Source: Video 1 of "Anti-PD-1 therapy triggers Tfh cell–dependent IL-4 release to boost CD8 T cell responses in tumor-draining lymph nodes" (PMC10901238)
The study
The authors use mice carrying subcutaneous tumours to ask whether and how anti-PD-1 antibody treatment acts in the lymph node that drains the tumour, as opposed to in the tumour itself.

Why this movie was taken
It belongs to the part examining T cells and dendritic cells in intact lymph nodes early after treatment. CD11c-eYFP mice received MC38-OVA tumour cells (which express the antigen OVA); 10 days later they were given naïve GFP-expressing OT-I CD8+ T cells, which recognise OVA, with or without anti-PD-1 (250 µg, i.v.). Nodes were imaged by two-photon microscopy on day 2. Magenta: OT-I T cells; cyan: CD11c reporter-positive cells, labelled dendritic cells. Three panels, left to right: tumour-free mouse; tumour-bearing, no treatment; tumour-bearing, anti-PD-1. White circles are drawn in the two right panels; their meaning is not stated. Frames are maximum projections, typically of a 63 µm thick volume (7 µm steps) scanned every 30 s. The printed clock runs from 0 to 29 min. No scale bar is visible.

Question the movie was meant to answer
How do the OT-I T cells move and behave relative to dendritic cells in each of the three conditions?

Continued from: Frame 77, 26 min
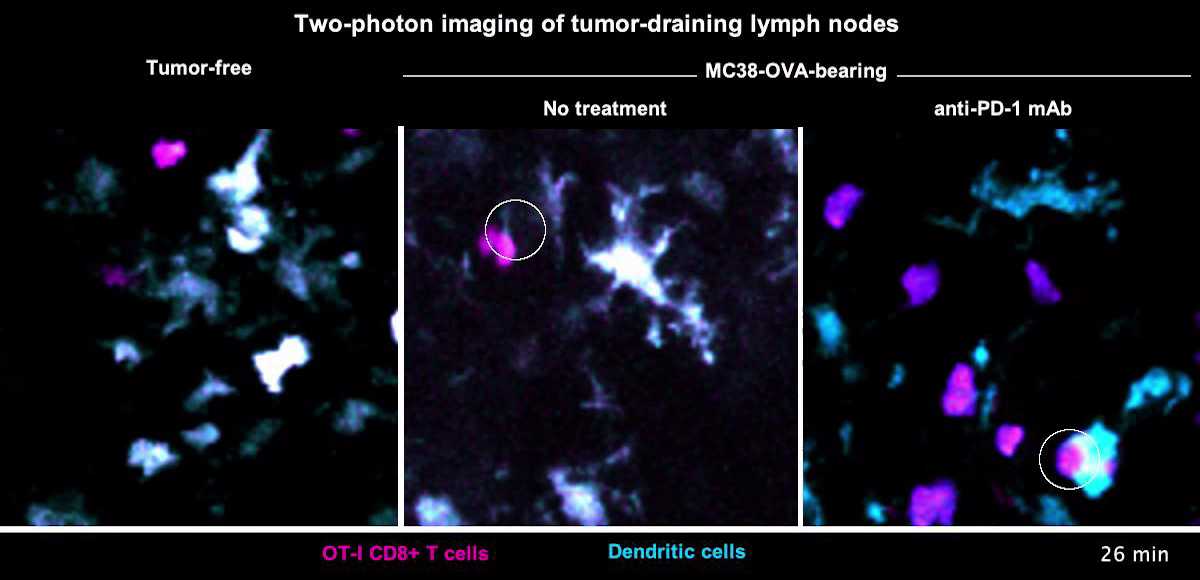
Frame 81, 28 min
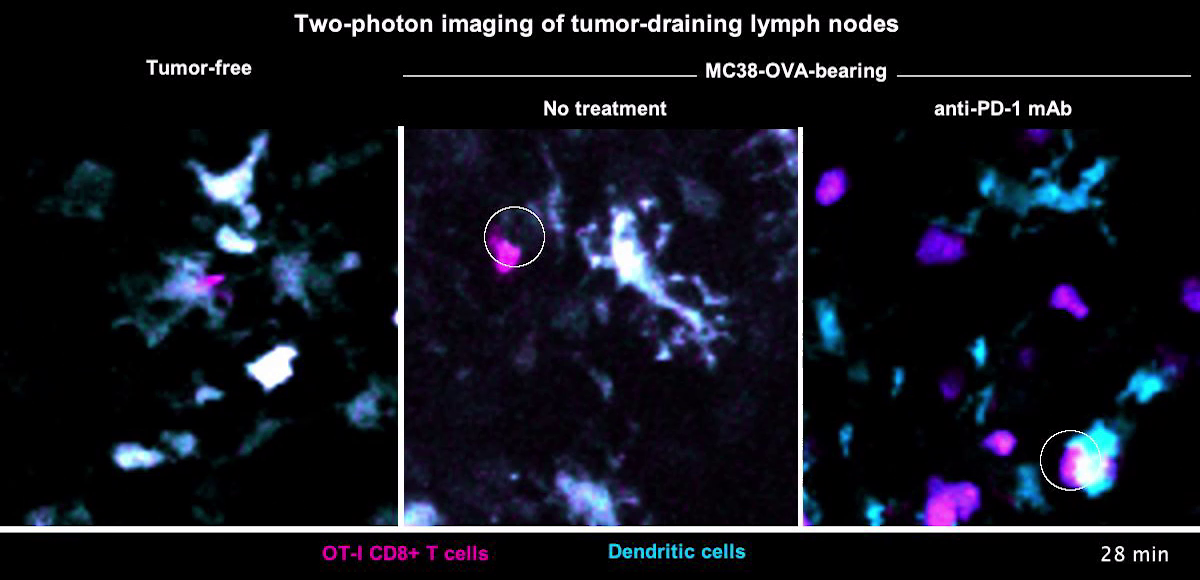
With anti-PD-1, the circled OT-I cell holds its dendritic cell at 28 min and settles further against it: its free part narrows to a crescent as the overlap broadens. The T cell may be spreading its contact face, as at an immunological synapse, but a shift in depth would look similar, and the overlap has widened and narrowed before. The OT-I signal on the dendritic cell's far flank has now lasted through successive scans but stays continuous with the circled cell's signal, so a protrusion of that cell is as plausible as a second engagement. The recent arrival shrinks and fades within a minute, probably leaving the imaged depth, while the neighbour reshapes alone. Others still migrate, one up to the branched dendritic cell.

In the untreated node, the circled cell reshapes but stays while the large dendritic cell elongates and rearranges its branches, so the T cell's arrest does not depend on that cell's shape.

In the tumour-free node, one OT-I cell exits as another crosses a branched dendritic cell from side to side within about two minutes, consistent with continued scanning.

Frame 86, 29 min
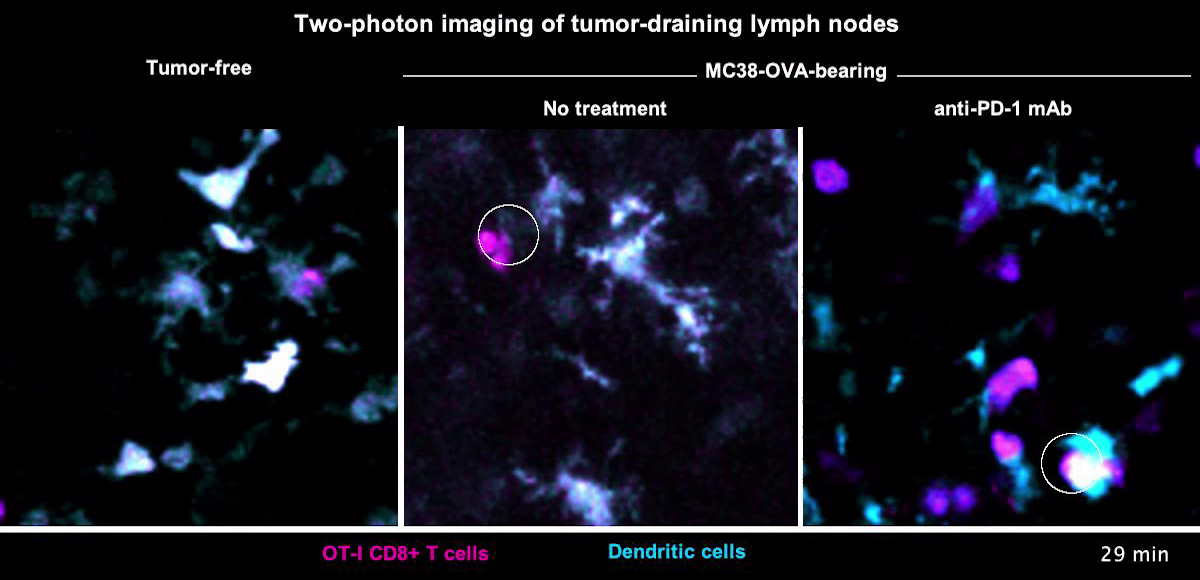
With anti-PD-1, the circled OT-I cell ends the movie still on its dendritic cell, after 29 min of contact in projection; over that time the two have shifted together by roughly a T-cell diameter. The overlap broadens again, to its widest, supporting closer apposition but not proving a synapse. OT-I signal persists on the far flank and remains joined to the circled cell's signal, with a dimmer waist at one scan, so one spreading T cell and two T cells on this dendritic cell cannot be told apart. Nearby, an OT-I cell elongates toward the neighbour and a thin CD11c-positive process, while another stretches up onto the branched dendritic cell. The large, already two-lobed OT-I signal below resolves into two dimmer, rounded bodies. They could be separating cells or a division, but depth changes prevent a choice.

In the untreated node, the circled cell reshapes and shifts slightly away from the nearest CD11c signal. Apart from drift shared with the surrounding tissue, it has moved less than its own diameter since the start. It remains confined, but its dendritic contact is less certain.

In the tumour-free node, an OT-I cell leaves one branched dendritic cell and probably the same cell reaches the next within about a minute, continuing serial scanning.

Confinement thus occurs with or without PD-1 blockade. Sustained dendritic contact is clearer with blockade, but one circled cell per condition cannot establish a treatment effect.

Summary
CD8+ T cells crawl among dendritic cells, sampling peptide–MHC; sufficient receptor signalling is known to halt crawling and strengthen adhesion, and PD-1 ligation can oppose that stop signal (PMC8465463).

In the tumour-free node, which should lack cognate OVA, OT-I cells kept searching. One crossed the brightest dendritic cell by 8 min, another let go of it by its tail at about 16 min, and one moved between branched dendritic cells by 29 min, usually within about two minutes per contact.

In the untreated tumour-bearing node, the circled OT-I cell stayed confined and reshaped for 29 min beside fine CD11c-positive processes, moving less than its own diameter apart from shared tissue drift, while other OT-I cells came and went.

With anti-PD-1, the circled OT-I cell kept its place on one bulky dendritic cell throughout, with an overlap that rose and fell and was widest at 29 min. The two shifted together by roughly a T-cell diameter. A neighbouring OT-I cell stayed close behind for over 20 min, sometimes across a small gap, then drew apart; later arrivals left. The dendritic cell grew and lost processes, and its outline shrank by about a third after 18 min, so the association survived marked remodelling. Other OT-I cells there still migrated.

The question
The movie answers it partly. Without tumour, OT-I cells move freely and make short, serial contacts (8, 16, 29 min). With tumour, confined and migrating OT-I cells coexist: the untreated circled cell stays put from 0 to 29 min, overlapped by faint CD11c signal for much of the time but less clearly at about 17–18 and 29 min. With anti-PD-1, one OT-I cell shows the most convincing prolonged association (0, 8, 18, 25 and 29 min) while others only scan. This fits antigen-driven arrest, which does not require blockade, and perhaps firmer engagement with it. One circled cell per condition, unequal cell numbers and projected depth prevent any claim about treatment effect.

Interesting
1. The untreated circled OT-I cell stays confined though no dendritic cell body clearly holds it. A fine process or a CD11c-negative presenting cell might tether it, or it may be intrinsically slow. Faint CD11c signal over it, often stronger than over passing OT-I cells, favours a fine process. Confident of the confinement, unsure of the cause. Test with finer z-steps, a membrane label and a calcium reporter, with MHC-I blockade.

2. OT-I signal repeatedly spreads across the treated dendritic cell: a small body at 7–8 min, then signal joined to the circled cell that reaches the far flank at 21–22 and 26–29 min. One T cell may be spreading or sending protrusions over its partner, or a second T cell may share it. Low confidence in either, because depth and GFP–eYFP spectral overlap could mimic contact. Test with two colours of OT-I cells, spectrally separate reporters and 3D synapse imaging.

3. A large OT-I signal in the treated node appears as two rounded bodies at 29 min. Division would suggest activated cells cycle here, but the signal was already two-lobed by about 27 min, so separating neighbours are at least as likely. Low confidence. Test with a Fucci or histone reporter and longer tracking.

